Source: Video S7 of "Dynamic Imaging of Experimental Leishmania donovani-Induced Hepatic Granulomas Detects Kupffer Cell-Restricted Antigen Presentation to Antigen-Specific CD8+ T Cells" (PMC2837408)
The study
The authors infect mice with L. donovani, a parasite that lives inside macrophages and induces granulomas (clusters of immune cells) in the liver. They use confocal and intravital 2-photon microscopy to ask which liver cells present parasite antigen to CD8+ T cells.

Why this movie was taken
To watch transferred T cells alongside resident liver macrophages. Green: CFSE-labelled OT-I CD8+ T cells, which recognise an ovalbumin peptide. Red: fluorescent nanobeads injected before infection to label resident macrophages (Kupffer cells). Blue is not explained for this movie; in the paper's other movies it is usually collagen (second harmonic signal). Left, two fields from mice with wild-type parasites (no ovalbumin); right, two fields with PINK parasites, which express ovalbumin. Infection day 14-21. Extended-focus views of z-stacks; each panel has its own clock, running about 33 min. The header reads 1 unit = 23 µm, but the panels' own scale bars differ (about 28-32 µm).

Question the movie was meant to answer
How do OT-I T cells move and contact nanobead-labelled macrophages, and does this depend on whether the parasites carry ovalbumin?

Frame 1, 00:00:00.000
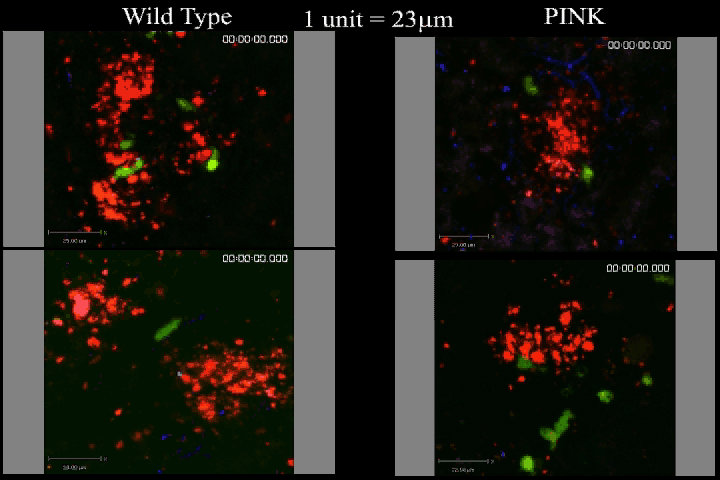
The system is the infected liver's granuloma, where Kupffer cells, the macrophages that normally line the sinusoids and clear particles from blood, gather around parasitised neighbours and are joined by T cells. Kupffer cells swallowed the nanobeads before infection, so the beads mark their phagocytic compartments. Parasites are not labelled, so a bead-filled cell may or may not be infected.

OT-I cells recognise an ovalbumin peptide on MHC class I. Only PINK parasites supply ovalbumin, so the wild-type fields show how these T cells behave without their antigen. In other tissues, T cells that meet antigen often slow, round up and hold on to the presenting cell, while those that do not keep crawling. The movie tests whether that happens here.

At the start, bead-laden macrophages are already massed in every field, consistent with established granulomas at day 14-21. OT-I cells sit in or beside them even with wild-type parasites, so ovalbumin is not needed for entry. One wild-type T cell is stretched between two clusters, a shape typical of crawling. In the PINK fields, one T cell abuts each cluster, while others, rounded or elongated, lie apart. Apposition in a projected stack does not prove contact, and only time will show who is moving.

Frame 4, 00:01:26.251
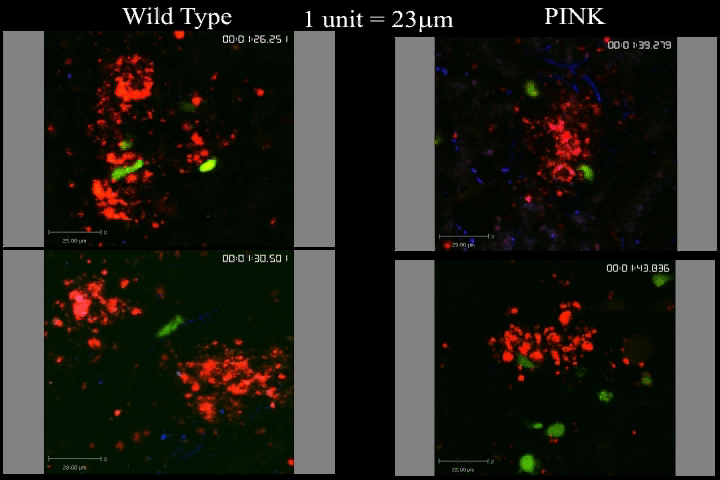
In this first minute and a half, macrophages stay anchored while T cells do the remodelling. The bead clusters keep their layout in all four fields, as expected of sessile Kupffer cells packed into granulomas.

Without ovalbumin, OT-I cells are not fast here: the stretched cell between the two wild-type clusters barely advances, so its shape, which I earlier read as typical of crawling, does not by itself mean travel. Another wild-type T cell beside a small cluster pulls its two-lobed body into a compact oblong without leaving.

With PINK, the T cell beside the upper granuloma reshapes into a crescent along the macrophage edge yet stays there, suggesting adhesion, though antigen recognition is unproven. Below the other PINK granuloma, a branched T-cell profile resolves into two bodies, one rounding up and the other shrinking. They are probably two overlapping cells parting, with one leaving the imaged depth, rather than a division. Retention next to macrophages occurs in both infections so far.

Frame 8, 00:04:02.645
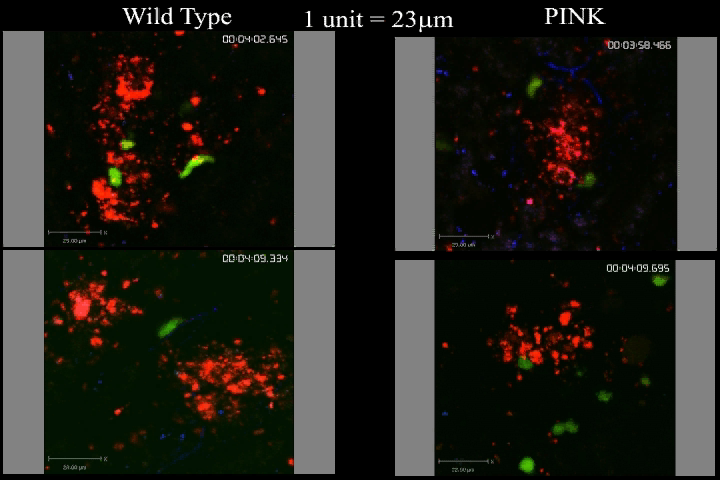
Without ovalbumin, OT-I cells cycle between contraction and extension while staying with macrophages. The compact wild-type T cell beside the small cluster first rounds up, then pushes a front along the macrophage edge until it is about 20 µm long. Its tip advances at several µm per minute, but its rear hardly moves. Probably actin drives the front while the rear still adheres, so the cell scans much macrophage surface with little travel. Its neighbour in the larger granuloma does the reverse, withdrawing its far end into a compact body beside the beads.

With PINK parasites, the T cells abutting the granulomas round up in place, consistent with sustained adhesion, but wild-type cells also stay, so this does not yet show antigen-driven arrest. Farther off, the PINK T cell whose small companion vanished becomes two-lobed again on its opposite side. Because the companion had separated by a clear gap before it faded, these new lobes probably belong to the remaining cell, and the earlier pair is still best read as two cells.

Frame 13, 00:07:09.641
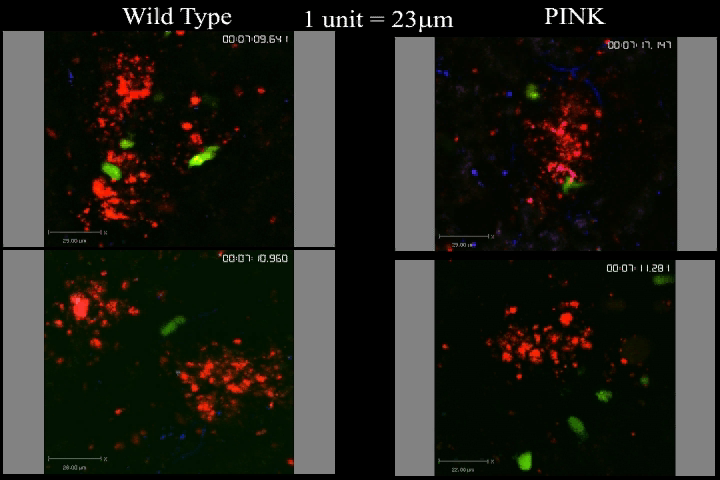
The PINK T cells beside macrophages prove mobile, which overturns my earlier suggestion of sustained adhesion. The one at the upper granuloma flattens and slides roughly 10 µm along the macrophage border, ending as an irregular body pressed against a ring of beads. It probably keeps contact with macrophages while moving its attachment sites, so it scans rather than arrests. At the lower granuloma, the abutting T cell dims and is gone by about six minutes, most likely by moving out of the imaged depth. Below it, the two-lobed profile becomes one oblique, elongated body, as expected of a single shape-changing cell.

Without ovalbumin, the T cell by the small cluster reverses. Its front reaches farthest at about 4.5 minutes, then is withdrawn by roughly 12 µm while the opposite end pushes out about 10 µm, so the cell returns almost to where it started. Actomyosin contraction probably retracts the front, and the search changes direction instead of carrying the cell forward. At the far end of that cluster, a dim T cell fades on one side of the beads and one appears on the other, probably the same cell passing them at a different depth. The T cell between the clusters still hardly moves. Thus ovalbumin has not produced an obvious stop signal here, though few cells are visible.

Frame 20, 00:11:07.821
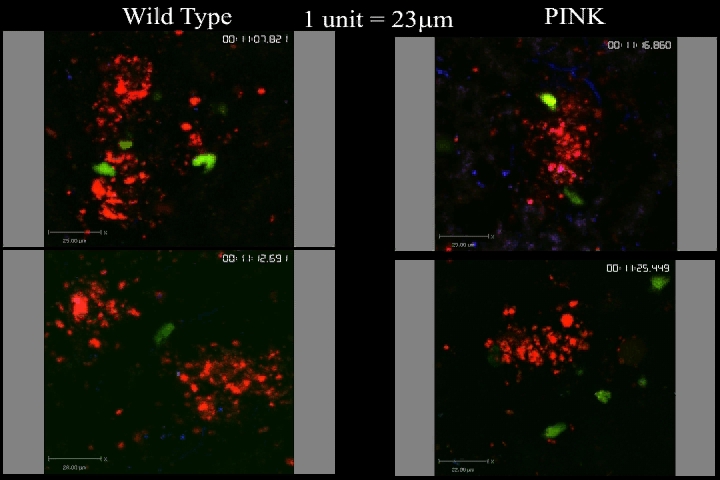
OT-I cells turn over around the PINK granulomas while the macrophages stay put. At the upper granuloma, the T cell pressed against the bead ring holds on until about ten minutes, then lets go. By eleven minutes it is a dimmer oblong separated from the beads, so its contact was transient, or with macrophages I cannot see. Meanwhile the rounded T cell at the opposite end moves about 10 µm and extends toward the macrophage border. Its brightening probably reflects a change in depth.

At the lower PINK granuloma, the oblique T cell reorients and shifts about 10 µm, mostly between eight and ten minutes. A neighbour shrinks in place and vanishes, probably leaving the imaged depth, and a faint T cell appears at the granuloma's edge.

Without ovalbumin, the T cell by the small cluster bends into a hook without leaving, while the one between clusters creeps about 5 µm. So far, wild-type cells look at least as retained as PINK cells, giving no sign of antigen-driven arrest.

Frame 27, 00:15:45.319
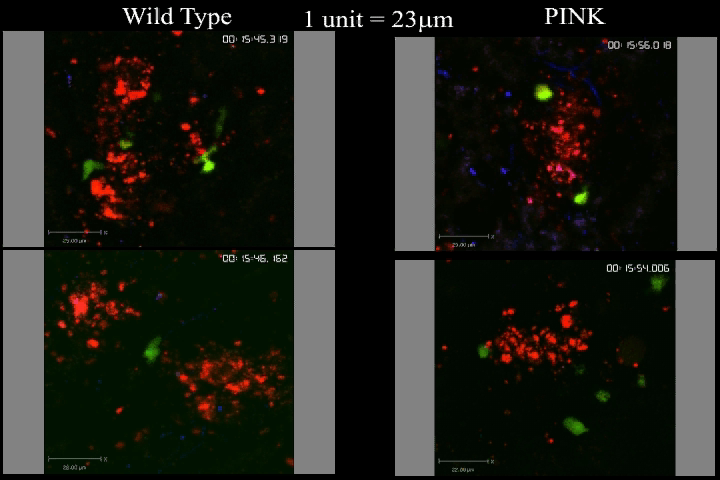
T cells in both infections now move by the same stretch-and-retract cycle, while the macrophages hold their layout. Without ovalbumin, the formerly sluggish T cell between the clusters first lengthens, then after about 14 minutes pulls in its rear, ending roughly 10 µm away. In the other wild-type field, the larger T cell of the big granuloma stretches outward near 13 minutes and ends about 8 µm away, at the granuloma's outer edge. With PINK parasites, the T cell below the lower granuloma also advances about 10 µm, stretching into two lobes near 13 minutes before becoming compact and stalling. This probably reflects frontal protrusion followed by actomyosin contraction.

At the small wild-type cluster, the hooked T cell branches across the beads, then gathers into a compact body with thin arms, while a dimmer T cell elongates toward it. They may touch or merely overlap in the projection.

At the upper PINK granuloma, the detached T cell brightens and rounds up just off the macrophages, so its earlier dimming was probably a depth change, and it lingers rather than departs. The opposite T cell rounds and backs away about 5 µm. A faint T cell at the lower granuloma brightens and fades repeatedly but stays at its edge. Lingering and crawling still occur with either parasite.

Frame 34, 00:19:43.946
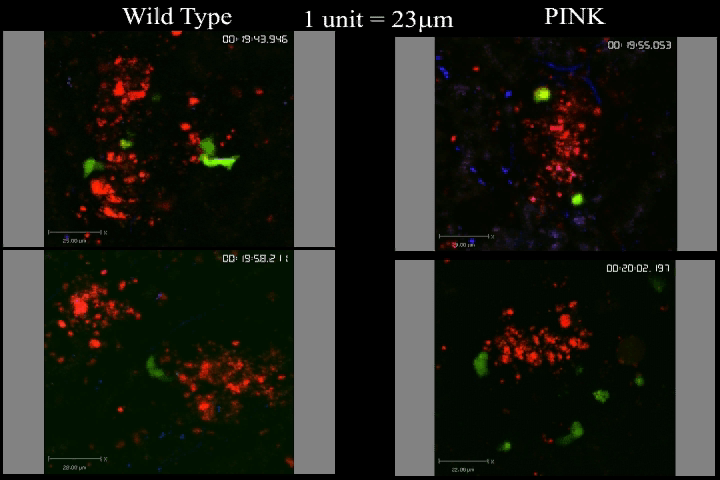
Without ovalbumin, OT-I cells continue to probe and reposition around macrophages. At the small wild-type cluster, the dimmer T cell travels about 15 µm to the beads and compacts beside the bright one. The bright cell first withdraws its arms, then after about 18 minutes sends a process away from the beads, reaching roughly 20 µm overall while its rear stays put. The two cells probably crowd the same macrophages, though projection could mimic touching. The T cell between the clusters shifts about 10 µm and curves, with a thin end pointing toward the larger granuloma. Two T cells in the other wild-type granuloma barely move.

With PINK, the two T cells flanking the upper granuloma are compact and nearly stationary. This could be antigen-driven arrest, but neither clearly holds a bead-labelled macrophage. At the lower granuloma, the edge T cell enlarges and slides about 5 µm along the border, the one below stretches into a hook, and a small T cell appears, probably from another depth. Behaviour still varies within each infection.

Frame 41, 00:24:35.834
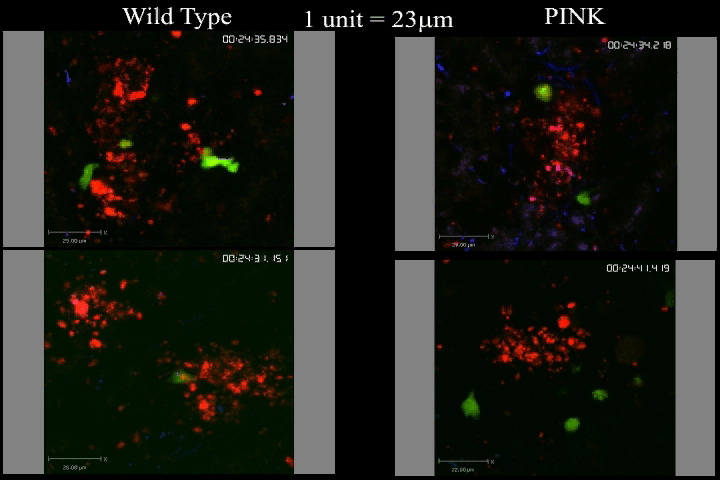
T cells now arrive at and leave macrophage clusters in both infections. Without ovalbumin, the T cell between the clusters advances roughly 13 µm (about 3 µm/min), thin end first, until it overlaps the edge beads of the larger granuloma. The thin end was therefore probably its leading process. In the other wild-type field, the T cell at the big granuloma's outer edge lengthens along the border, still beside the beads.

With PINK, the edge T cell at the lower granuloma lets go. It stretches away from the beads by about 23 minutes, then pulls in its rear, ending some 20 µm off. Its attachment was transient, at least to this border. The hooked T cell below rounds up, while the two flanking the upper granuloma stay, although the lower one becomes irregular and shifts a few micrometres. A wild-type arrival and a PINK departure run against a simple ovalbumin stop signal, but one cell of each is too few to set a direction.

At the small wild-type cluster, the bright T cell forks, then shifts most of its bulk away from the beads along a thin neck. Its profile still merges with its dimmer neighbour's, so contact and overlap are indistinguishable. The macrophages hold position.

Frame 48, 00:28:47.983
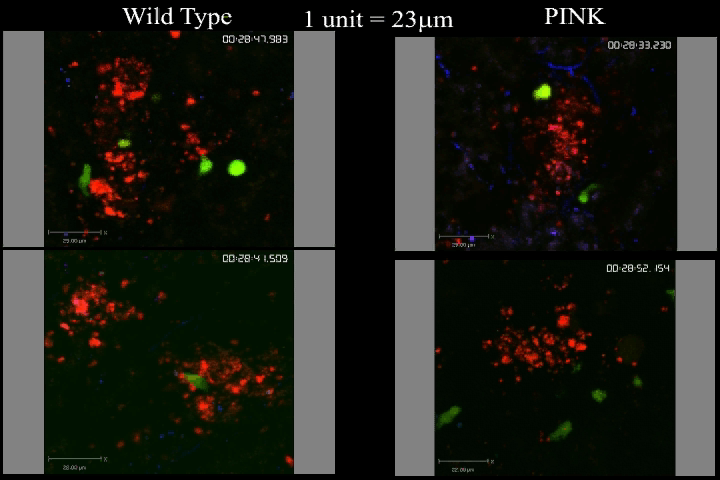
Without ovalbumin, the bright OT-I cell finally lets go of the small cluster, about seven minutes after it sent a process away from it. Its rear releases by about 25.5 minutes, leaving a short tail that is absorbed by 28 minutes into a round body some 10 µm across. Actomyosin contraction probably drives this recoil. The dimmer cell stays and compacts beside the beads, so the merged profile was two cells, and their apposition was transient. The T cell that reached the larger granuloma moves about 8 µm further among its beads, arriving rather than merely brushing its edge.

With PINK, the T cell that left the lower granuloma does not return: it elongates again and crawls about 11 µm farther from the macrophages. The rounded one below the granuloma also stretches. The pair flanking the upper granuloma remain, the lower one extending a thin process without travelling. Rounding by itself thus cannot signify antigen recognition here, since a wild-type cell does it after leaving macrophages.

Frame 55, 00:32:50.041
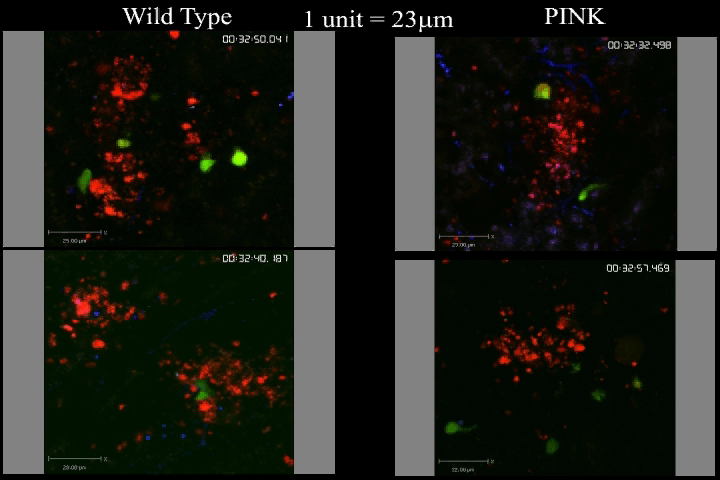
OT-I cells end the recording still alternating between stretching and contracting around anchored macrophages. Without ovalbumin, the T cell that entered the larger granuloma pushes roughly 7 µm deeper and compacts among the beads. The one released from the small cluster drifts only about 5 µm, while its former neighbour stays beside the macrophages.

With PINK, the T cell below the lower granuloma pulls in its long body within about a minute, then keeps drifting as it dims, ending some 8 µm farther from the macrophages. The T cell that left that granuloma also rounds up, and by about 32 minutes bears a thin process on the side facing back toward the macrophages. Because this appears after rounding, it is probably a new protrusion rather than an unreleased rear, though the cell does not travel back. At the upper granuloma, one T cell stays compact and the other lengthens its thin process while its body holds, so it is anchored but not quiescent.

These few cells therefore show no clear ovalbumin-dependent arrest. A modest shift in contact duration would need many tracked cells, with infected macrophages identified.

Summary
In the infected liver, Kupffer cells concentrate in granulomas and form a fixed scaffold that OT-I cells explore. The bead-filled macrophages kept their layout for 33 minutes, apart from small internal rearrangements. The T cells repeatedly pushed out a front, held on behind, then drew in the rear or, in one clear case, withdrew the front and reversed, probably through actin-driven protrusion and actomyosin contraction.

With wild-type parasites, a T cell searched back and forth at the small cluster from 0 to 18 minutes, extended away, released its rear by about 25.5 minutes and rounded up, while a neighbour stayed. Another, sluggish until about 14 minutes, reached the larger granuloma near 24 minutes and went deeper. A third crept over 20 µm from between the bead masses of the big granuloma to its outer border by about 24 minutes, then stayed there.

With PINK parasites, a T cell pressed against the upper granuloma's bead ring detached by 11 minutes but lingered nearby. At the lower granuloma, an edge T cell left by 24 minutes, crawled on about 11 µm by 29 minutes and rounded up, while one below alternately stretched and rounded. T cells therefore surveyed macrophages, often slowly, and their shape did not reliably predict travel.

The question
The movie answers this partly. It shows how OT-I cells behave: slow, intermittent crawling, with prolonged or transient apposition to macrophages (0, 4 and 15 minutes). It does not show that ovalbumin changes this. At 24 minutes a wild-type T cell is entering a granuloma while a PINK T cell has left one; at 32 minutes a wild-type cell remains in place and the PINK pair still flanks the upper granuloma. A review of intravital work, including this infection, likewise reports that T cells enter granulomas without needing their antigen and that antigen presentation there appears limited (PMC3573688). With two fields per parasite, few T cells, unlabelled parasites and projected depth, a modest difference in contact time could be missed. True contact and antigen recognition cannot be established.

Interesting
1. One small wild-type T-cell profile in the upper field's large granuloma stayed almost exactly in place throughout, while a neighbour crept past it. Antigen-independent adhesion, inflammatory cues or confinement could hold it. At less than half the area of crawling T cells, it might also be only partly within the imaged depth, or a remnant taken up by a macrophage. I am confident it was stationary, not why. Integrin blockade, calcium imaging to detect receptor signalling and a viability marker would separate these.

2. Two small, rounded PINK T cells beside the lower granuloma did not move relative to the tissue, since their few micrometres of shift match the drift of the beads, although no beads lay against them. They may be engaging bead-free antigen-presenting cells, trapped in sinusoids, or unhealthy. My confidence in any one cause is low. Labelled dendritic cells, hepatocytes and vessels, plus a viability marker, would help.

3. The bright wild-type T cell sent out a process after about 18 minutes and had shifted much of its bulk outward along a thin neck by 22.5, but its rear released only by about 25.5. Rear adhesion may limit departure from macrophages. Confidence is moderate, because a neighbour overlapped it. Single-cell 3D tracking with integrin or myosin inhibition would test this.

